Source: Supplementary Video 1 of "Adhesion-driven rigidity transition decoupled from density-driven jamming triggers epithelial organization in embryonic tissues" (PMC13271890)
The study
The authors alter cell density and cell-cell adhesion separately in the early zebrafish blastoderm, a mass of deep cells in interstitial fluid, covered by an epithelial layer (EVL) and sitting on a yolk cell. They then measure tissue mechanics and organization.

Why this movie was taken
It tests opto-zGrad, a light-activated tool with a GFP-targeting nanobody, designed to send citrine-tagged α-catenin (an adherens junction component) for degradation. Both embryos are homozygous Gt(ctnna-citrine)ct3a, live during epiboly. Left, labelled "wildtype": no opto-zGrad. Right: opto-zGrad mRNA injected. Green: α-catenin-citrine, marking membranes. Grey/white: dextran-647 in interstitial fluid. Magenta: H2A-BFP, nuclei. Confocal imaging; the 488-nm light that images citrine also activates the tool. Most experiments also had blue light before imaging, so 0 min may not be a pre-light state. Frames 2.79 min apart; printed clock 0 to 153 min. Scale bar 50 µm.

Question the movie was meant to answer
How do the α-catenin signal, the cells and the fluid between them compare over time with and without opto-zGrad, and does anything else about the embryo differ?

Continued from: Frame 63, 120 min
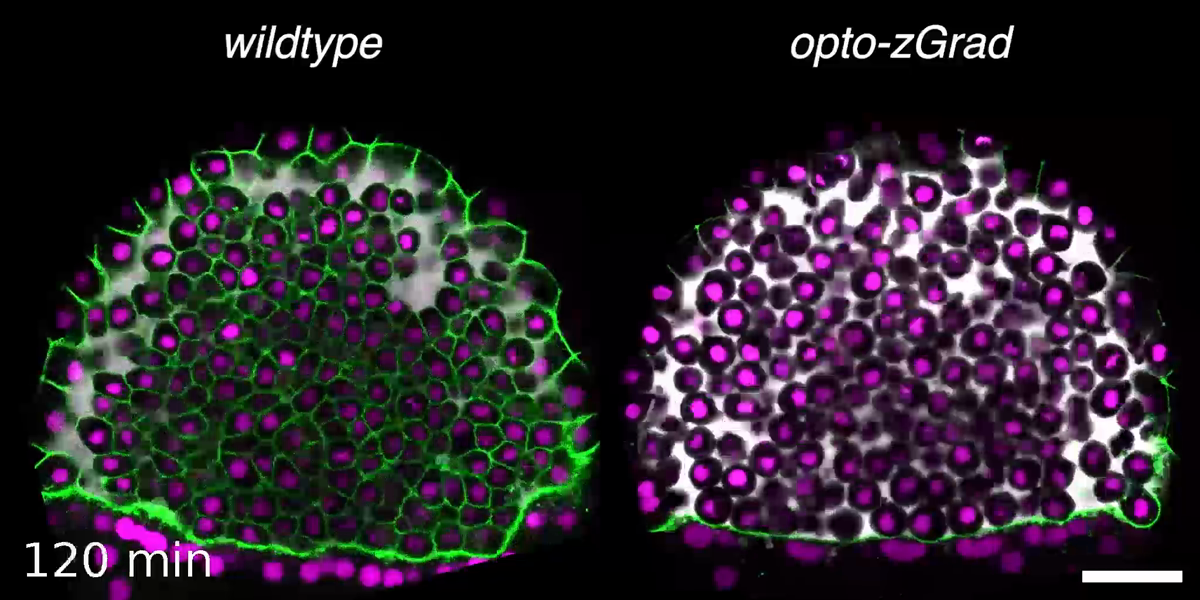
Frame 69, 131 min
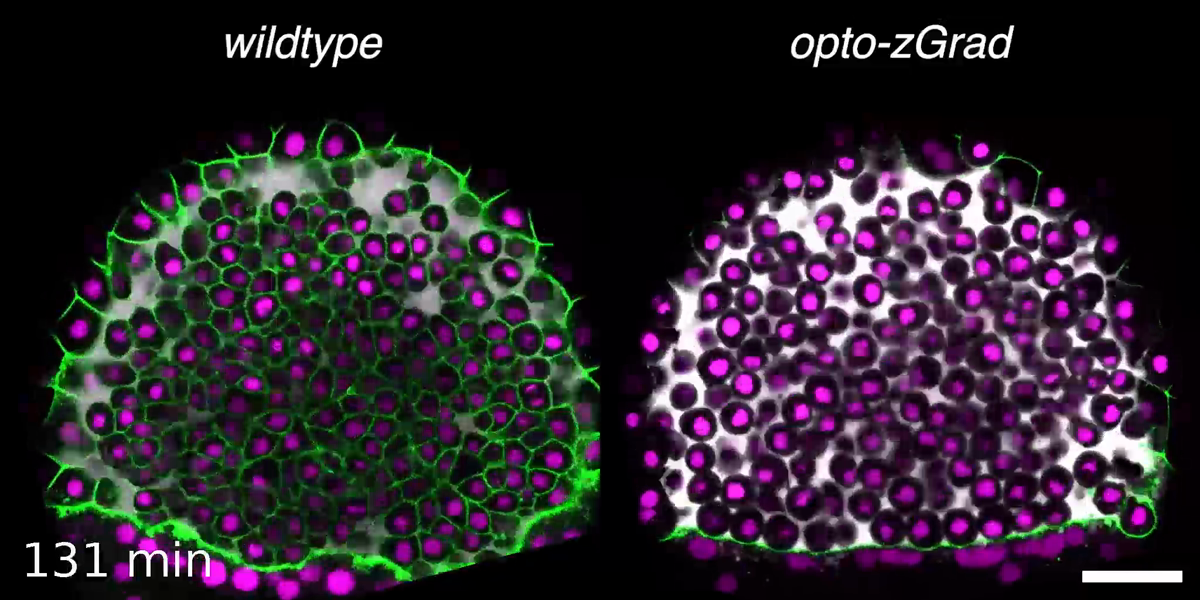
The wildtype blastoderm holds its bonded core while fluid shifts around it. Deep cells move into the large pocket on one flank and break it into smaller spaces by 131 min, whereas dextran remains beneath the animal EVL and along the opposite flank. One small gap opens among the lower inner cells while α-catenin-citrine still outlines their neighbours, so exclusion of fluid from the core is strong but not absolute. Cells moving through the plane could contribute.

Opto-zGrad deep cells stay round and lack visible membrane citrine, yet fluid broadens again beneath their animal EVL from about 125 min, as it had around 84–100 min, and remains near one yolk margin. This qualifies the contrast at 120 min: fluid can gather under the EVL without visible deep-cell α-catenin, perhaps because the EVL still retains fluid as loose cells shift. What this tissue lacks is a fluid-poor, compact core. One upper inner cell has a metaphase plate at 122 min and separated chromatin by 128 min, so division continues without restoring packing.

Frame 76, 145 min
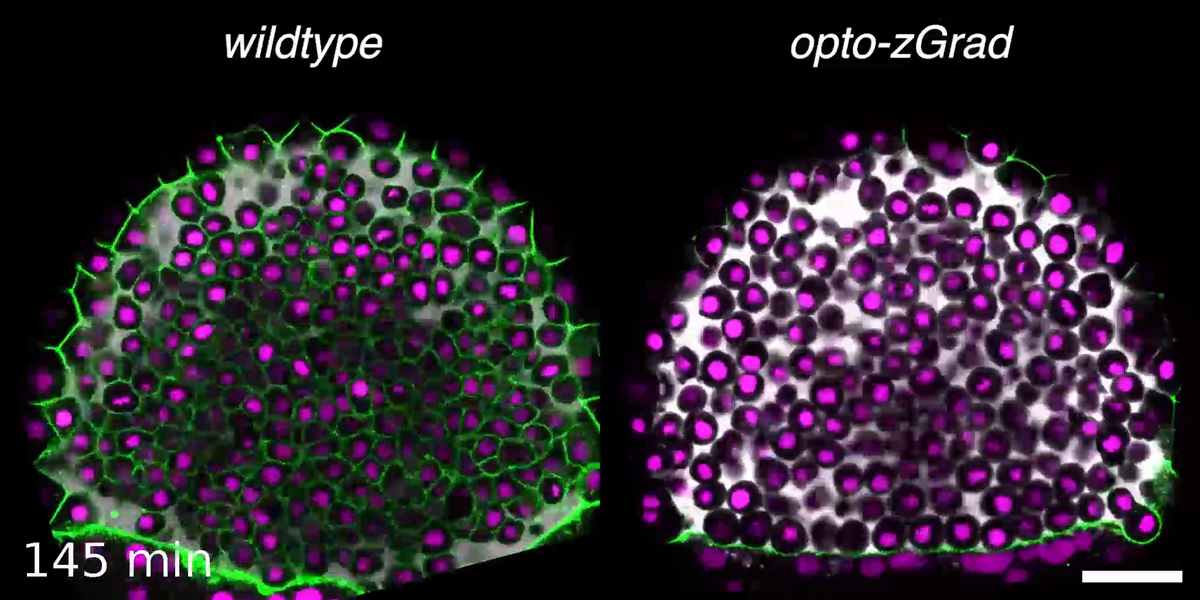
The wildtype blastoderm now gives way along the yolk as well as beneath the EVL, leaving its bonded core between fluid-rich layers. From about 134 min, dextran spreads between deep cells and the yolk interface near both margins, and by 145 min it forms elongated spaces there. The earlier picture of a fluid layer only under the EVL was therefore incomplete. Fluid probably collects where deep cells meet a different surface, because those contacts are weaker than contacts between deep cells. The interface has also kept receding, leaving the blastoderm more than 200 µm deep in this section, so yolk movement or a shifting plane could also open the gap; part of it now lies outside the field. Deep cells near the animal pole round up, some with metaphase plates by 145 min, so mitotic rounding probably contributes, while the core keeps its citrine-lined polygons.

Opto-zGrad deep cells enter mitosis too: one just beneath the upper fluid space forms a metaphase plate by 145 min. Others sit in a row along the citrine-positive yolk interface but stay round, so being next to a surface that retains α-catenin does not restore broad contacts between them.

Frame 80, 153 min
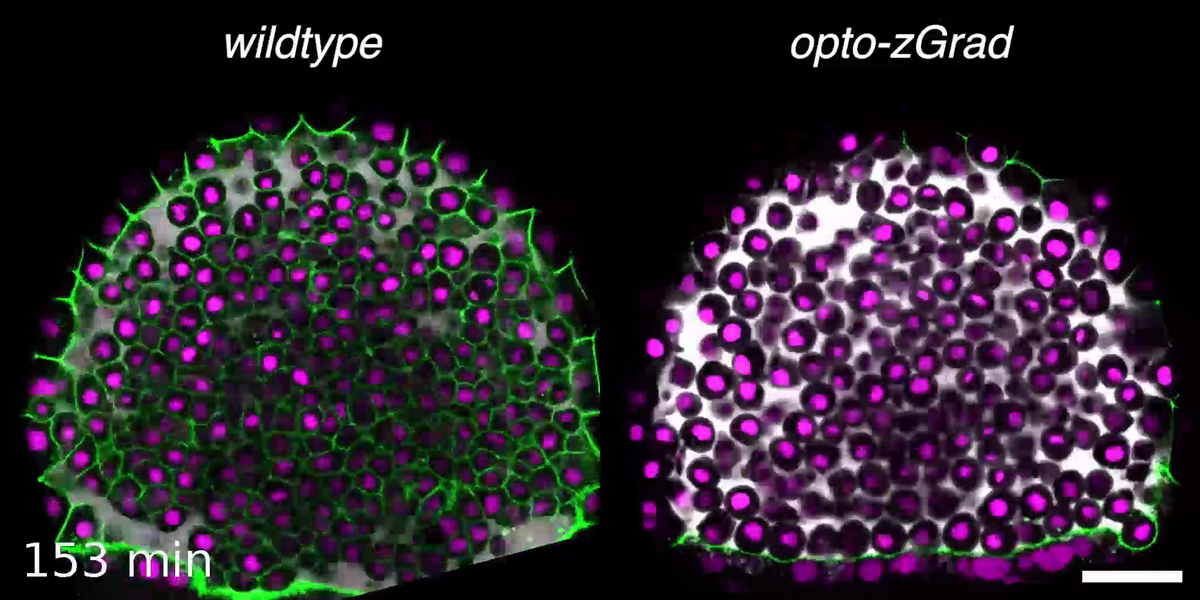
Opto-zGrad deep cells keep dividing without compacting. One inner cell aligns its chromosomes by 147 min and separates them by 150 min. A cell nearer the flank has two separated chromatin masses by 147 min, with two smaller cells in its place by 150–153 min. Small, rounded cells now crowd parts of the interior, while fluid widens along one flank. The 131-min contrast therefore needs softening: fluid can partly shift outward here too, perhaps because loose cells fill space, but the interior gains no polygons or citrine-lined contacts. Only one cell in the corner beside the yolk keeps a full citrine outline.

The wildtype blastoderm keeps its bonded core between fluid beneath the EVL and along the yolk. Deep cells narrow one flank pocket, while the yolk-side spaces persist.

Across the movie, wildtype contacts open and close reversibly, whereas fluid fills about a fifth to a quarter of the opto-zGrad section throughout and its interior cells never restore broad contacts. This supports α-catenin loss preventing compaction rather than blocking division. The steady fading of its EVL borders suggests that depletion continued during imaging, but without a pre-light or unlit injected control the movie does not show light dependence.

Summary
The early blastoderm packs its deep cells by balancing contact expansion against cortical tension. α-Catenin links cadherins to actin and, from other work, helps contacts hold under load (PMC3722483).

In the wildtype, citrine-lined polygons filled most of the tissue at 0 min. Contacts then opened and closed: pockets grew until about 25 min, partly closed by 39 min, spread several layers deep on both flanks at 92 min, and closed again in the upper layers by 100 min. By 120 min a bonded core lay inside a fluid-rich layer beneath the EVL, and from about 134 min fluid also collected along the yolk. Mitotic rounding probably contributed to some loosening.

In opto-zGrad, deep cells had almost no membrane citrine from 0 min and stayed mostly round in connected fluid. They changed neighbours and divided throughout (for example, chromosomes separated at 97, 128 and 150 min), and became smaller and more numerous, as in the wildtype. Division did not restore broad contacts.

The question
The movie answers the comparison clearly. Wildtype deep cells retain citrine-lined contacts and a packed region throughout, whereas opto-zGrad interior cells lack both. Fluid fills about 22–26% of the opto-zGrad section at all times, against 6–13% in the wildtype. Division continues in both, and yolk syncytial nuclei enlarge and brighten in both.

The tool's action is shown only partly. Deep-cell loss precedes the movie, but loss at the EVL happens during it: opto-zGrad border citrine halves by about 35 min and falls by more than 90% by 100 min, while the wildtype loses about 40%. Citrine persists along the yolk interface and around one corner cell. Light dependence is not shown, and one embryo per condition, without an unlit injected control, cannot exclude injection effects or variation between embryos.

The section also changes shape. The wildtype deepens from about 135 to over 200 µm as its yolk interface recedes, while opto-zGrad goes from about 175 to 205 µm. Since blastoderm height normally shrinks during doming (PMC5364273), tilt, plane or stage may explain this.

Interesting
1. Opto-zGrad EVL citrine declines with a half-time near 35 min, slower than the 19 min reported for zGrad on this protein in older embryos (PMC6384026), while the yolk interface loses only about half over the movie. These pools may turn over slowly or be less accessible. Confidence is high for the EVL loss and low for the cause. Quantify each pool in three dimensions, with and without blue light, alongside FRAP.

2. Wildtype fluid gathers beneath the EVL and later along the yolk around a bonded core; sub-EVL fluid rises from about 8% to over 30% while core fluid falls from about 16% at 22 min to 3%. Contacts at these boundaries may be weaker than those between deep cells. Confidence is moderate for the pattern, since deep dextran signal may be dimmed by scattering, and low for the cause. Segment fluid volume in three dimensions and measure contact angles, then alter EVL fluid transport separately from adhesion.

3. The opto-zGrad EVL still divides and bounds the dextran-filled space after losing most visible α-catenin-citrine, and fluid intermittently broadens beneath it (84–100, 131 min). Tight junctions or residual α-catenin may keep it sealed. Confidence is moderate for retention and low for the cause. Test with a leakage assay and EVL tight-junction depletion.

